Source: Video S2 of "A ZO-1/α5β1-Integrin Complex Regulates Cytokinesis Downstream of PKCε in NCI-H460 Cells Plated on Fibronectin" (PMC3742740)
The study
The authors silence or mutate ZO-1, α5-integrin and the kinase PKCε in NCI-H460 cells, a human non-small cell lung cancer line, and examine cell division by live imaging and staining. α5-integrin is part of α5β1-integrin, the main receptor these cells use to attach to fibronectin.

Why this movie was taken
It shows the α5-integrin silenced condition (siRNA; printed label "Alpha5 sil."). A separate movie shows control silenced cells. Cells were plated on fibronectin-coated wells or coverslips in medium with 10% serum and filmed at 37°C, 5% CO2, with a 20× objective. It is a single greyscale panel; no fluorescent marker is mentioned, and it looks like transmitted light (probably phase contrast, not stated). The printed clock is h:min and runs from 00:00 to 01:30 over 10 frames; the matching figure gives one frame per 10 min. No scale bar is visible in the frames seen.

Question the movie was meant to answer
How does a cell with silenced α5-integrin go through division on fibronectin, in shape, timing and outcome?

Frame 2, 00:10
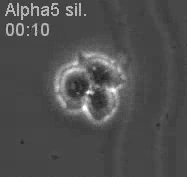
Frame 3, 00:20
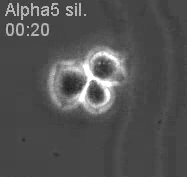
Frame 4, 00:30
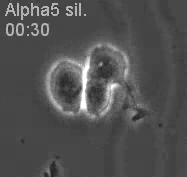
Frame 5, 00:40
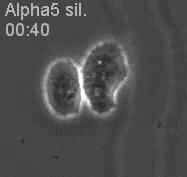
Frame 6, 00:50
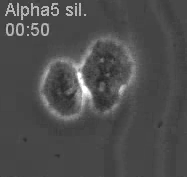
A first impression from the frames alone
Only one of three deep furrows regresses, early and quickly, while the other two hold. Seen: a sharp cleft at 00:20 has lost its inner part by 00:30, is a shallow dent at 00:40 and is nearly smooth at 00:50. The left daughter's boundary stays sharp throughout. At 00:10 the failing cleft had a bright outer notch but only a paler band near the centre. Known: furrows can regress when the ring or midbody is poorly anchored or lacks a central spindle. Inference: the failed furrow may have lacked a proper midzone, for example between two poles with no chromosomes shared between them; this is earlier than a pure abscission defect would predict.

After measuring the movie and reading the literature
One of three furrows reopens, two stay
In one filmed lung cancer cell treated to remove its fibronectin receptor, three lobes pinched apart but two of them appeared to join again within 10 to 20 minutes, leaving two cells; the paper already describes three-way furrowing followed by fusion.

Missing tests first: there is no membrane, DNA or tubulin label and only 1 tripolar cell, so cause and true membrane reopening are untested, and the control movie was compared by eye only.

What is seen: in this 1 cell, filmed with its α5-integrin silenced, three round lobes meet at a point at clock 00:20, separated by three bright clefts. Of the 3 clefts, 1 is lost: by 00:30 the cleft between the two right lobes has lost its inner part, and by 00:50 only a trace of its outer notch remains.

The ridge between the right lobes falls from 189 grey levels above the lobe ends at 00:20 to 39 at 00:30 and 20 at 00:40, against an internal texture SD of 21. The ridges around the left daughter stay at 138 to 198 through 01:20. The inner part goes first and the rim last. Drift is under one pixel at that time.

Measurements that weaken this: the right dark cores are still separate at 00:30 and merge at 00:40, so 10 to 20 minutes is the fair timing. The right-pair value returns to 43-58 by 01:00-01:20, which looks like granules. A holding ridge dips to 138. Brightness saturates at 00:20. The two holding furrows soon form one boundary.

The best explanation is a three-way division in which one furrow reopened. Halo fading through flattening is a real concern, since halos fade in controls too, but there the two outlines stay distinct by eye.

The first reader's cause, a missing midzone, cannot be judged. Its one piece of image evidence goes against it: at 00:10 a surviving cleft is as pale inside as the failing one, 64 against 65. Trapped chromatin or weak anchorage would look the same. Silencing is cell-wide and does not by itself explain why one furrow failed.

Repetition is not testable: 0 of 4 other movies has a tripolar division.

The paper reports 'tripolar or bipolar furrowing and finally daughter cells fusing together in telophase', and Figure 2A shows this cell merging. It does not remark that only one furrow fails. Its 90 min panel does not match the 01:30 frame and shows the left boundary as diffuse, which limits 'hold' to the movie.

Nearest elsewhere, PMC13325660 documents cytokinesis failure during or after tripolar mitosis with polyploid progeny, and PMC2289843 unequal chromosome sharing between three poles. This is a real but ordinary event already shown in the source; the only thing left is a remark on selectivity from one unlabelled cell.

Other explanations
1. Missing midzone between two poles sharing no chromosomes (first reader). For: one cleft fails early while its neighbours hold. Against: its image evidence, the pale band at 00:10, is equal at a furrow that holds; no tubulin or DNA. About 0.35 as the reason for selectivity.
2. Loss of α5-dependent anchorage (authors). For: condition label, the control cells in S3 and S5 divide, paper's staining. Against: silencing is cell-wide, so alone it does not explain selectivity; 1 cell. About 0.35 as a contributor.
3. Chromatin trapped between the right lobes. For: a known cause of regression. Against: no DNA image. About 0.2, overlapping with 1.
4. Lobes overlap or touch, membrane intact. For: phase halos fade as cells flatten, also in S3 controls. Against: control outlines stay distinct by eye, here they become one. About 0.1.
5. Surface groove over one cell, never a near-complete furrow. For: a halo in a groove can saturate. Against: round separate lobes at 00:20. About 0.2; partly compatible with the best explanation.
6. Drift, splice or focus. Against: sub-pixel drift at the event and the same frames in Figure 2A. Below 0.03.

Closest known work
Nearest: PMC3742740 (source, opened): the same cell, tripolar furrowing then fusion. Left as new: only the remark that 1 of 3 furrows failed, inner end first, within 10-20 minutes.
PMC13325660 (opened at passages; 2026): spontaneous tripolar mitoses in MCF10A with polyploid progeny from cytokinesis failure during or after tripolar mitosis, backed by live imaging and FISH. Differs: cell line, no integrin silencing, no cleft-by-cleft record in what I read.
PMC2289843 (opened at passages): unequal chromosome sharing in tripolar divisions (2-2-0, 3-1-0, 4-0-0); a tetrapolar metaphase can give three nuclei. Does not follow furrows in the passages.
PMC6721694 (opened at passages): multipolar division, cytokinesis failure and daughter fusion after heat; cites bridges and lagging chromosomes as causes of regression.
PMC3208627 (opened at passages): multipolar mitosis of tetraploid cells and p53; no single-furrow regression in the passages.
PMC6702736 (opened at passages): detached cells stop at abscission and regress when septin is lost; later and bipolar.
PMC3382600 and PMC4049663: search abstracts only.

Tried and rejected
Hull deficits usable only for 00:40 to 01:10: debris merges at 00:30 and the faint rim is lost at 01:20 and 01:30. The pale band at 00:10 as a predictor was rejected: a surviving cleft is as pale. Drift, splice and focus artefacts rejected. Halo fading as the full explanation judged unlikely by eye from S3; the ridge measurement was not run on S3, so that control is visual only.

